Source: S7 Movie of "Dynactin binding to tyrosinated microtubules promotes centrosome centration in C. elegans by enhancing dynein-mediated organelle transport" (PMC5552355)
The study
The authors use genome-edited C. elegans to ask what the microtubule-binding activity of dynactin, an activator of the motor dynein, does in the one-cell embryo. This activity lies in the CAP-Gly domain and an adjacent basic patch of the dynactin subunit p150 (gene dnc-1). G45R and F26L are single point mutations in the CAP-Gly domain, matching human mutations linked to neurodegenerative disease.

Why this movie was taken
To compare the first mitotic division in controls and CAP-Gly mutants at high time resolution. Three embryos are shown side by side, labelled left to right: wild type, G45R, F26L. GFP::histone H2B marks chromosomes and GFP::gamma-tubulin marks centrosomes (spindle poles); both appear in the same greyscale channel. Anterior is left. One frame every 2 s, 136 frames (about 4.5 min), no printed clock. The methods for 2 s imaging describe maximum projections of 12 planes 1 µm apart; that this applies here is likely but not stated. Scale bar 10 µm.

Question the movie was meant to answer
How do the chromosomes and spindle poles move and arrange themselves over time during division, and does this differ between wild type and the two mutants?

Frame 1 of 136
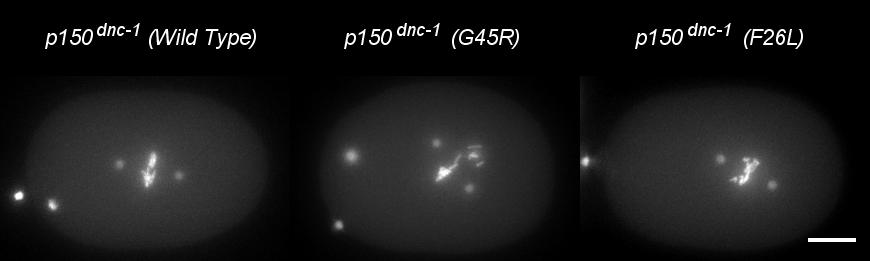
Each one-cell *C. elegans* embryo is preparing to segregate its maternal and paternal chromosomes on its first mitotic spindle. GFP::histone H2B marks the chromosomes, and GFP::gamma-tubulin marks the two centrosomes that form the spindle poles. Normally, dynein with its activator dynactin pulls on astral microtubules to bring the pronuclei together, then centres and rotates the centrosome pair onto the anterior-posterior axis. Cortical dynein later pulls the spindle toward the posterior, making the division unequal. The mutations test how much of this work needs dynactin's own grip on microtubules through the p150 CAP-Gly domain.

All three embryos appear to be in prometaphase or early metaphase, with condensed chromosomes between poles about 12 µm apart. The wild-type spindle is central and about 10° off the long axis, its chromosomes already gathered into a narrow plate. In G45R, the spindle is tilted by about 54° and lies 3–4 µm posterior of the cell centre. Several of its chromosomes lie beyond the posterior end of the forming plate, between the poles rather than near either one; they may still be grouped by pronucleus of origin. F26L is tilted by about 27°, sits about 5 µm posterior of centre and has a ragged plate. Other wild-type embryos start with spindles near mid-length and only about 9° off axis (PMC13712525), so incomplete centration and rotation probably explain the mutant positions, although one frame cannot show how they arose. The bright spots at the anterior are probably polar bodies.

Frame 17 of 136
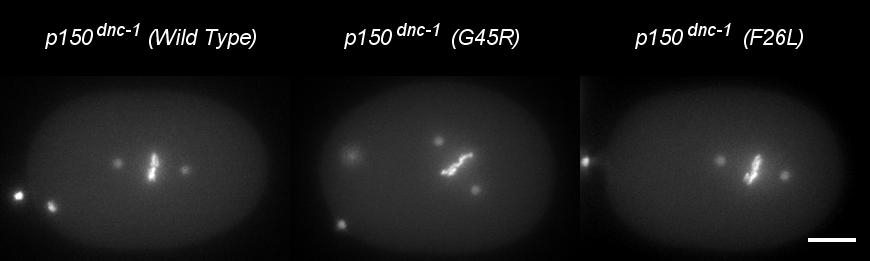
Chromosomes congress quickly in all three embryos, but the mutants have not quite finished after these 32 s. G45R catches up most dramatically: its stray posterior chromosomes join the main group within about 10 s, and the whole set then narrows between the poles, with both ends of the plate still bent. F26L draws in its protruding chromosomes within the first few frames and tightens its plate more gradually, with one end still splayed toward the anterior pole, while wild type only narrows a plate that was already formed. Kinetochore microtubules and motors probably bring the chromosomes into line, so G45R can still build a metaphase plate, and its earlier scatter may partly reflect a younger stage.

Spindle orientation diverges more. The F26L spindle turns from roughly 27° to 17° off the long axis, mainly because its posterior pole swings toward that axis, whereas G45R stays near 50° with no net rotation. All three spindles lengthen by about 1–2 µm. Weak or unbalanced astral pulling could explain G45R's persistent tilt, but the movie does not measure force.

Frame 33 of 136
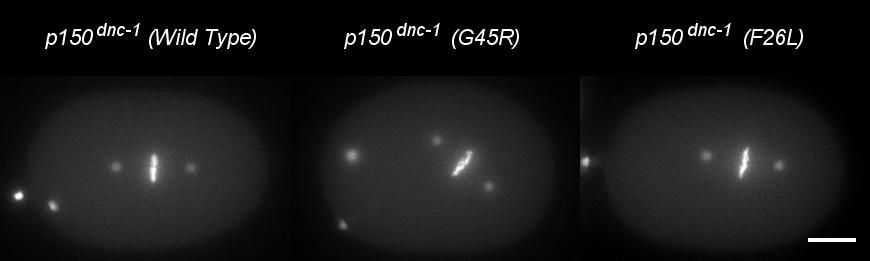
All three embryos are still in metaphase, with sister chromatids together. Congression now finishes in both mutants: F26L draws in the last protruding chromosomes at the end of its plate by about 46 s, and G45R by about 52 s.

Both mutants also make late corrections to spindle position. The F26L spindle moves about 2 µm anteriorly, toward the cell centre, as its tilt falls to under 10°. The G45R spindle begins to rotate, from roughly 50° to just over 40° off the long axis within about 14 s, and then pauses there. Its posterior pole moves outward while the anterior pole hardly shifts, which carries the spindle further posterior. The wild-type spindle stays near the centre, within about 5–6° of the axis.

The F26L shift suggests that centring forces, probably dynein-dependent, still work but act late. G45R's rotation could come from astral pulling or from the elongating spindle fitting the egg's shape. Each spindle gains about 1.5–2 µm in length, so elongation itself looks similar.

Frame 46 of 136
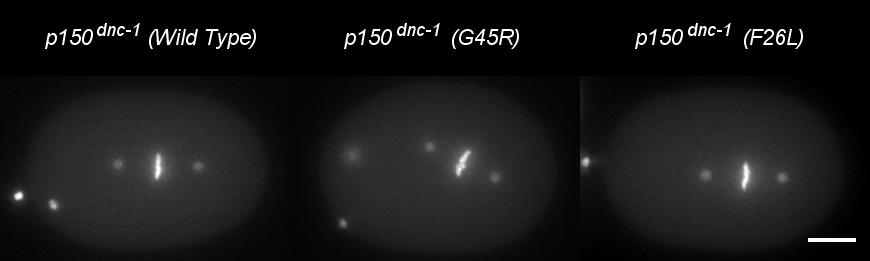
All three embryos remain in metaphase with their sister chromatids together, while forces on the asters keep repositioning the spindles. G45R holds its tilt just above 40° for about 16 s, then turns to about 25° in the next 10 s, a rate near 1.5° per second, with both poles swinging in opposite directions around the plate. It lengthens by only about 0.5 µm, which weakens my suggestion that elongation drives the turn. A torque from astral microtubules, probably pulled by remaining dynein activity, fits better.

The wild-type spindle is not static either. It shifts up to about 2 µm posteriorly, slips partly back, and rocks roughly 10° one way and then 5° the other. In other studies, cortical dynein produces posterior displacement and transverse rocking, so this may be their onset. F26L also rocks slightly, but its whole spindle drifts about 3 µm sideways across the long axis, suggesting unbalanced lateral pulling. Mutant dynactin therefore still permits substantial spindle movement, although one embryo per genotype cannot separate mutant effects from normal variation.

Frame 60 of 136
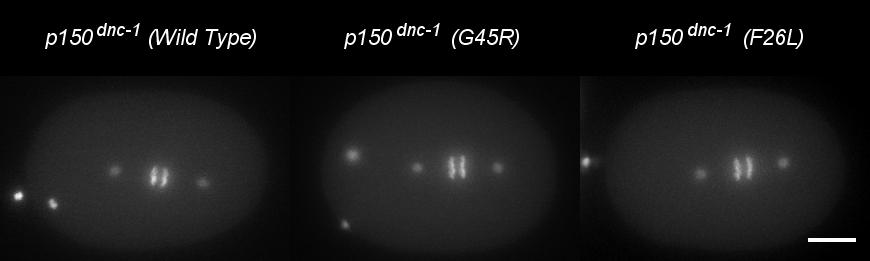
All three embryos enter anaphase: cohesin holding the sister chromatids together is presumably cut by separase, and each plate splits into two parallel sets. F26L separates first, at about 106 s, with G45R and wild type following within about 4 s, and all sets end about 2 µm apart. Thus neither mutation visibly blocks chromosome release. After the split, spindles lengthen by only about 1 µm, roughly half of this early separation in wild type and G45R and less in F26L. Each set also moves about 0.3–0.7 µm toward its pole, as reported for early anaphase in other zygotes (PMC12621997), although the merged plate makes the starting distance approximate.

Spindle rocking becomes more vigorous in wild type: its axis tilts about 7° one way, then swings to about 12° the other way around sister separation. F26L makes reversals at least as large, and its spindle returns toward the long axis, so the earlier sideways drift was not a lasting imbalance. G45R instead turns in one direction, from about 25° to full alignment, fastest around sister separation but no faster than in its metaphase turn. Stronger cortical pulling at anaphase, probably by dynein, could drive the swings, whereas G45R's alignment had already begun and need not depend on it.

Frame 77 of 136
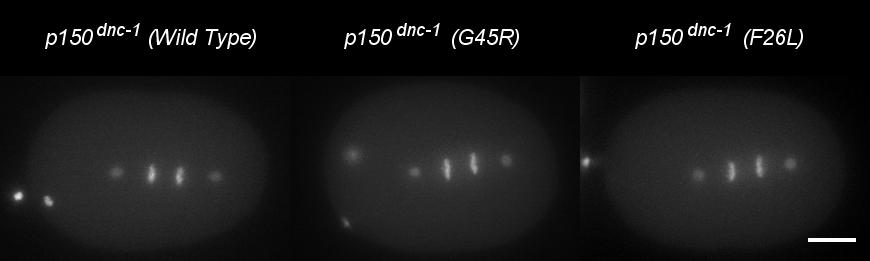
All three embryos pull their sister chromatids apart, and wild type rocks its spindle most strongly. The sister sets move from about 2 to nearly 6 µm apart in 34 s while spindles lengthen by roughly 2–2.5 µm, with no visible laggards. Chromatids also move about 0.5 µm closer to their poles, so spindle elongation, now the larger part, still shares the work with a modest poleward approach.

The wild-type spindle tilts to about 25°, then swings through the axis to about 15° the other way within 16 s, its poles moving in opposite directions over similar distances. Its midpoint also shifts another 1.5 µm or so, to about 4 µm posterior of the cell centre: the displacement that makes this division unequal. Both mutant spindles already lay about that far posterior and hardly shift. F26L reverses too, mostly through a posterior-pole excursion of about 5 µm, while its anterior pole moves less. G45R only drifts to about 13° and starts back. In other studies, cortical dynein pulling on astral microtubules drives this rocking, more strongly at the posterior. G45R may therefore generate weaker or less coordinated transverse pulling while still elongating normally, although a single embryo cannot establish this.

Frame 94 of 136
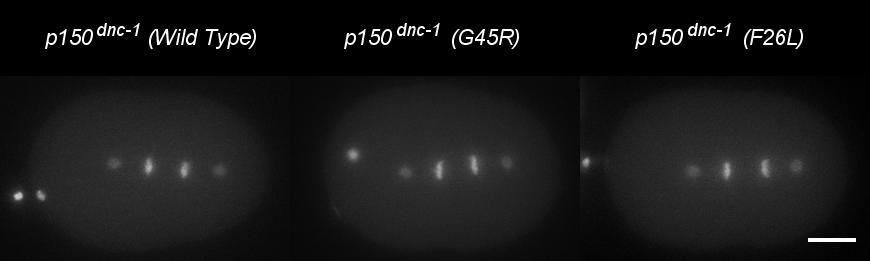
The spindles now separate the sister chromatids almost entirely by anaphase B, in which the poles move apart. Over these 34 s the sister sets go from about 6 to 7.5–8 µm apart while pole-to-pole distance grows by roughly 1.3–2.2 µm, least in wild type. Chromatid-to-pole distance stays nearly constant, so the earlier poleward approach has largely stopped. Astral pulling on the poles probably drives this elongation. In G45R it comes mostly from the anterior pole moving outward.

Transverse rocking separates the genotypes more clearly. The wild-type spindle tilts to about 20°, swings through the axis to nearly 15° the other way within about 16–18 s, then starts back, still close to its earlier amplitude. F26L makes one more swing, from about 9° to 3° on the other side, and is quiet within about 3° of the axis by the end, while G45R stays near 5°. The mutants may therefore sustain the coordinated, alternating cortical pulling of rocking less well than they sustain elongation. F26L's slightly later stage could contribute, since rocking normally dies down late in anaphase.

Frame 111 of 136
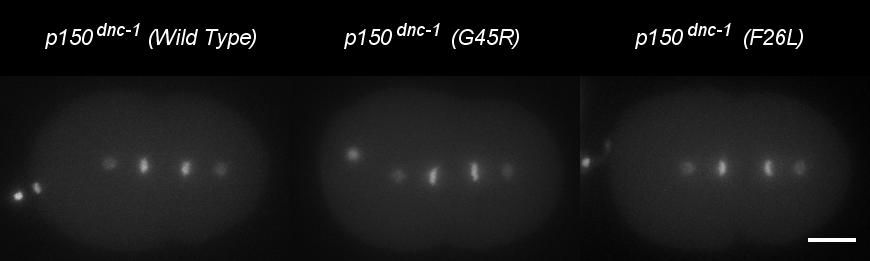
The wild-type spindle finally loses its rocking while anaphase B continues in all three embryos. Its axis swings to about 20° within 12 s, back through the long axis to only about 7° on the other side 16 s later, then returns to near alignment. This damping probably reflects weakening transverse pulling at the cortex. F26L and G45R stay within about 6°. Wild type made its 20° swing with sister sets nearly 8 µm apart, the same separation at which F26L was already quiet, so F26L's later stage no longer explains its weak rocking well.

Spindle elongation continues at similar rates: sister sets reach about 8.5–9.5 µm apart and pole distances about 23 µm, with chromatid-to-pole distance steady. The anterior pole makes most of the outward movement, especially in G45R. All three embryos also begin to flatten or dent slightly near the spindle midzone, most clearly in G45R, probably the start of cytokinetic furrowing.

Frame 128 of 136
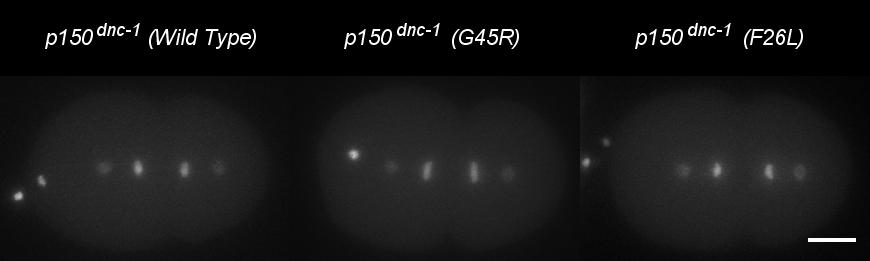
All three embryos move from chromosome segregation toward cytokinesis, with the cortex furrowing around the spindle midzone while anaphase B continues. The furrow is clearest in G45R, where it now notches both sides of the cell; wild type and F26L are only shallowly indented. Signals from the midzone and asters presumably position actomyosin constriction here. The midzones lie roughly 2–3 µm posterior of each embryo's centre, so both mutants still appear set for an unequal division, with a larger anterior daughter.

The sister sets reach about 10 µm apart in wild type and G45R and 11 µm in F26L. Poles are about 24 µm apart in all three, and chromatid-to-pole distance hardly changes, so elongation still does most of the work. F26L's sets are further apart because they lie slightly closer to their poles, not because its spindle is longer.

Wild type makes another small swing, to about 7–8° within 16 s, then returns to the long axis. This continues the damping, probably as alternating cortical pulls fade. G45R and F26L stay within about 5°, so the genotypes now look alike: the main difference was in earlier alignment and rocking.

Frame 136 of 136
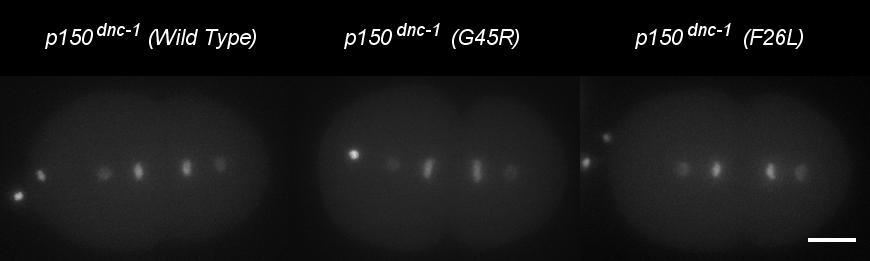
The spindles are approaching the end of anaphase B. Over these last 16 s the sister sets and the poles each separate by only about 0.3–0.4 µm more, leaving the poles roughly 24 µm apart in all three embryos. That is slower than earlier, although the interval is short. The sisters are still compact bars, so nuclei have not visibly re-formed, and the furrows remain shallow, deepest in G45R.

The wild-type spindle turns about 5° off the long axis, its anterior and posterior poles moving in opposite directions, so some alternating transverse pulling persists, probably from residual cortical dynein. Tilt stays within about 3–4° in G45R and 2° in F26L.

Overall, these mutants congress, segregate and elongate much as wild type does, but G45R aligns late and both rock less. Dynactin's microtubule grip may thus matter most for spindle positioning, though each genotype is represented by a single embryo.

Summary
On its first mitotic spindle, each one-cell embryo aligns its chromosomes, splits sister chromatids and carries them apart, while forces on the astral microtubules position the spindle. In other studies, cortical dynein supplies much of the anaphase force, and length-dependent cytoplasmic dynein forces drive earlier centration (PMC13712525).

At 0 s, wild type already has a central, nearly aligned plate. G45R has scattered chromosomes on a steeply oblique spindle, F26L a ragged plate and a milder tilt, and both spindles lie posterior of centre. Both mutants complete congression by about 55 s. F26L nearly aligns by 64 s, whereas G45R turns from about 50° to 25° by 90 s and aligns fully around sister separation. Sisters part at about 106–110 s in all three embryos, F26L first.

Wild type then moves to about 4 µm posterior of centre and rocks vigorously, tilting up to 20–25° until about 200 s before damping. F26L quietens earlier, and G45R oscillates weakly. Poles move from about 12 to 24 µm apart, and sister sets reach 10–11 µm. Faint dents appear from about 205 s and become shallow furrows around midzones lying 2–3 µm posterior of centre.

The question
The movie answers the question partly. Chromosome behaviour is clear: all three embryos form plates (frame 33), separate sisters by frame 60 and segregate them without visible laggards (frames 77–136). A short poleward approach contributes at first; later the poles moving apart does nearly all the work.

The differences lie in spindle positioning. G45R starts steeply tilted and aligns late (frames 1–60). Both mutant spindles begin posterior and drift back, whereas wild type starts central and is displaced posteriorly. Wild type rocks longest and most strongly (frames 60–111), F26L stops sooner and G45R rocks weakly. This fits a role for dynactin's microtubule binding in positioning and transverse pulling more than in segregation.

This movie has one embryo per genotype, slightly different stages and no view of pronuclear migration or centration. The companion 10 s movie (S6) shows another embryo of each: both mutant spindles form tilted and posterior, F26L there at about 50°, and both rock less than wild type, though G45R still reverses by about 10° each way. The tilt therefore recurs but varies, and neither movie locates its cause.

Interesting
1. G45R corrects its tilt in steps, turning at about 32–46 s, 80–90 s and 104–120 s with slower stretches or pauses between. The last two turns are equally fast, near 1.5° per second, although one precedes sister separation and the other spans it. Intermittent astral pulling that does not wait for anaphase could rescue failed early rotation, with confinement of a longer spindle by the egg's shape a possible help. The timing is clear, the cause uncertain. Depleting GPR-1/2 or LIN-5 in G45R, or changing egg shape, would test this.

2. In late anaphase, the anterior pole makes most of the outward movement (frames 77–136): about 2.5 µm against 1 in wild type, 4.4 against 1.1 in G45R, and 3.1 against 2.1 in F26L, although posterior pulling is generally stronger. Posterior pulling may fade first, or nearness to the posterior cortex may limit that pole. I am fairly sure of the movement, less so in F26L, and less of the reason. Tracking many embryos and cutting the midzone with a laser would compare pulling on the two poles.

3. Gamma-tubulin at the poles becomes dimmer and more diffuse by frame 136, most in G45R, and fades far more than the cytoplasm, probably as pericentriolar material disperses on mitotic exit. In other studies, PP2A and cortical pulling together disassemble this material (PMC5829501). My confidence is moderate, because bleaching and focus could contribute. Imaging SPD-5 with gamma-tubulin at lower exposure, or inhibiting PP2A, would test it.

